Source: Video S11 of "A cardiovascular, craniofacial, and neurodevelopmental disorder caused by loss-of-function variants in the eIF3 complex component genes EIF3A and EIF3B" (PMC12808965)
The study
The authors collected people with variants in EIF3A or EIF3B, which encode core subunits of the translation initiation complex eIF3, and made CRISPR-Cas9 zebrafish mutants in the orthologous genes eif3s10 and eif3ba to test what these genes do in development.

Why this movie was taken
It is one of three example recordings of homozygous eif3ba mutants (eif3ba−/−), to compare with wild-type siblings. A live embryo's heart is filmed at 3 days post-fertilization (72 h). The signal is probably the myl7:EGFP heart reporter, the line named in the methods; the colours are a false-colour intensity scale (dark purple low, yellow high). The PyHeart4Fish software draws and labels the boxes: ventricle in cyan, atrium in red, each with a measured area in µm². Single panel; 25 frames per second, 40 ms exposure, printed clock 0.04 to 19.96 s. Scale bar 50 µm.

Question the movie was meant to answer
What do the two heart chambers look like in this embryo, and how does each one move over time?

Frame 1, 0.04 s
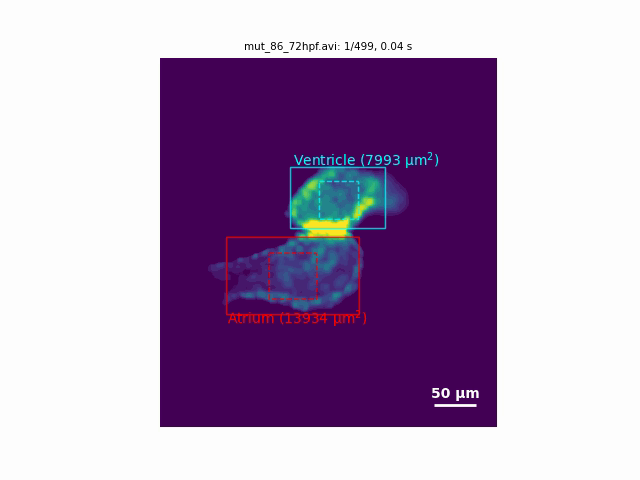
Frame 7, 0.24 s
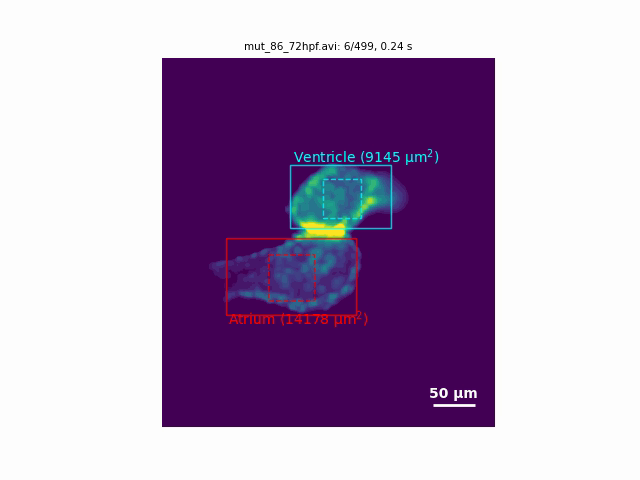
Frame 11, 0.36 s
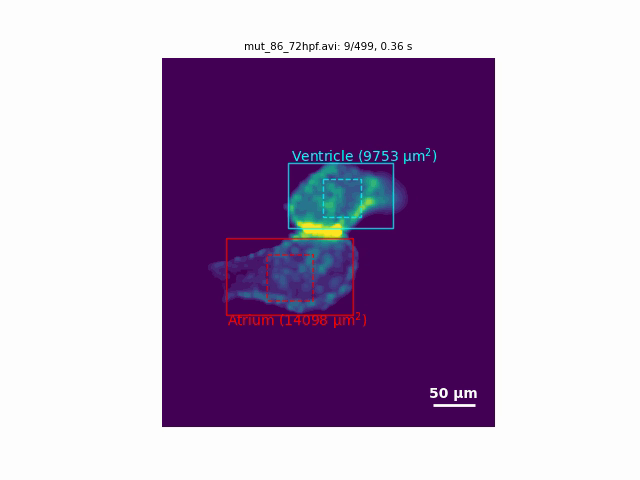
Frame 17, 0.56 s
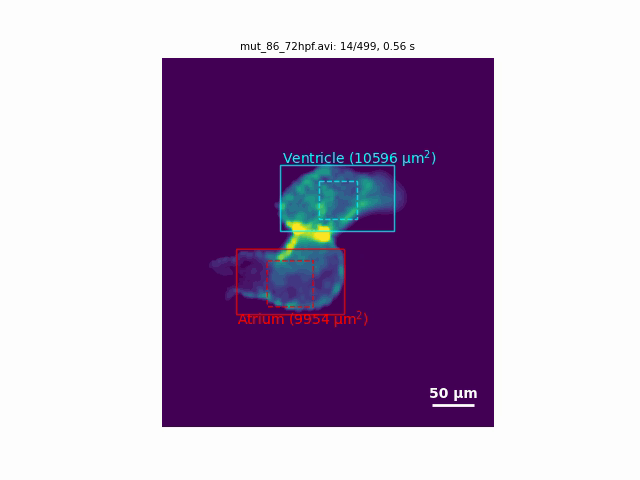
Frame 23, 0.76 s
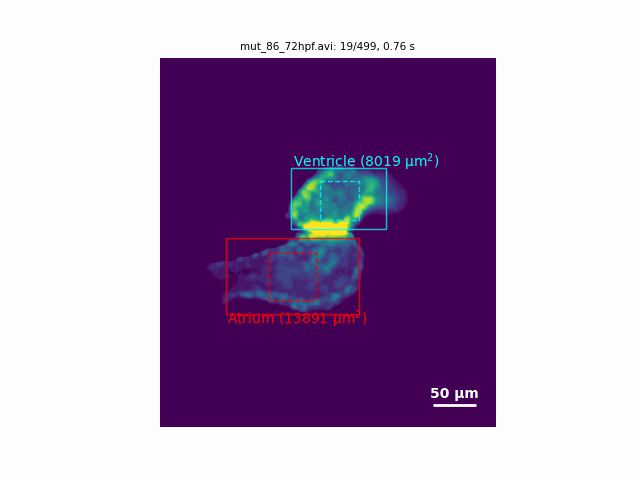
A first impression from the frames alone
The atrial squeeze, not early recoil, seems to move the ventricular free wall most. Seen: between about 0.04 and 0.36 s the box enlarges largely toward the outflow end, and the free wall moves out only a few micrometres. With the atrial squeeze (0.36 to 0.56 s) the free wall shifts by roughly 10 µm while the outflow-side box edge hardly changes. In the kymograph, which samples a line beside this wall, passive filling leaves only a faint trace, whereas every atrial contraction brings a strong, sudden incursion; the trace stays faint through both pauses. Inference: box area probably overstates early filling, so the notes' three-quarters share before the atrial squeeze may be wrong. This small ventricle may depend strongly on the atrium. The canal also shifts the same way, so part of the step may be whole-ventricle displacement rather than filling.

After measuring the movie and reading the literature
Atrial beat shifts the whole ventricle base
In one slow-beating mutant zebrafish heart the outer ventricle wall steps outward with every atrial squeeze, but most of that step is the base of the ventricle sliding together with the valve canal, and the ventricle's outline grows by roughly half before the squeeze and half during it.

The decisive test, labelled blood or volume imaging, cannot be done on this movie, so filling is inferred from a flat myocardial outline in one embryo.

The first reader saw the outer ventricular wall move mostly with the atrial squeeze, and suspected that the software box exaggerates early filling and that the ventricle leans on its atrium.

The motion is real. Aligned on the independent shrinking of the atrial box, the wall steps outward in 25 of 25 atrial beats, more than in early relaxation in 22 of 25. Mean movement is 3.9 µm early and 9.5 µm with the atrium; independent alignment raises the early share from 29 to 41%. The wall waits at an intermediate plateau in 19 of 24 beats. The outflow and venous tips stay nearly still, so frame shift and beat-linked panel rescaling are unlikely main causes.

Much of the step is displacement. The canal and neck move the same way, and the ventricular centroid moves by more than half the atrial wall step in 25 of 25 cycles. A smaller difference survives subtraction in 22 of 25. The chamber also enlarges: early relaxation mainly widens it, and the atrial phase mainly lengthens it.

The claim about the box is only partly right. Printed areas put 59% of growth before the atrial beat in 12 beats, not three-quarters. The true outline gives 41 to 60% depending on threshold, with early growth larger in just 13 of 25 cycles. Any box bias lies within that uncertainty. The box edge does advance over a nearly fixed outflow tip, but distant regions brighten at the same time, so display rescaling may contribute.

Special dependence on the atrium is not shown. Two wild types had no plateau in 45 beats, and in one beat read frame by frame the ventricle enlarged as the atrium shrank. Yet the wall in that fish rises over a median of seven frames, so its early share remains unmeasured. In another eif3ba mutant the wall moved inward in 8 of 13 atrial beats and outward in 4, so the pattern is not a shared mutant trait. That the slow rhythm simply reveals the plateau is inference.

The paper does not discuss filling, but a Figure 4E trace matching this movie's pauses shows the resting level and the extra atrial dip. Figures 3 and S7 add nothing on this. Atrial systole driving canal flow in embryos is already published (PMC3751826). This is a correctly seen motion with a probably ordinary explanation.

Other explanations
1. Pure translation, no expansion (about 12%). For: centroid motion explains about 70% of the atrial step. Against: the wall still moves more in the atrial phase after subtraction in 22 of 25, and area and long axis grow.
2. Unusual dependence of this small ventricle on its atrium (about 8%, not tested by any manipulation). For: 40-59% of outline gain is in the atrial phase. Against, weakly: in the one wild-type beat read frame by frame (WT_1) printed area was flat (8,749, 8,788) and then rose to 11,528 and 14,737 µm² as the atrium shrank. But the WT_1 wall rise takes a median 7 frames, so some wall motion may come earlier; the wild-type early share was not measured.
3. Display artefact as main cause (about 5%). Panel scale and brightness vary with the beat, but tips stay put while the wall moves, and width is about 332 px before and at the atrial peak.

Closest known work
Nearest opened: PMC3751826 (passages), flow model with particle velocimetry in wild-type zebrafish embryos, 20-120 hpf: atrial systole drives forward canal flow and the canal oscillates. Same: atrial-phase inflow and canal motion. Differs: no early versus atrial split, no eif3 mutant. Left as new: only the two-phase outline split and sideways base shift in one eif3ba mutant.
PMC5679653 (passages): weak-atrium mutants have an underdeveloped ventricle and poor function. Same: ventricle relies on atrium. Differs: light-sheet volumes, other mutant.
PMC10126419 (passages): pyHeart4Fish, threshold-based chamber areas; no such bias reported in the passages read.
PMC6826023 and PMC5278526: abstract only.

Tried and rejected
Fixed-row chamber areas with automatic atrial onset failed on this movie, giving 5 of 25 where independent box alignment gives 22 of 25, because the dim atrial outline grows at atrial onset; its wild-type and Mut_12 shares are therefore not used. Automatic box height failed, so areas were read by eye. Tip-to-tip scale check failed. Atrial-box folding in other movies is jittery. Six literature searches gave no direct embryo measurement of early versus atrial filling.

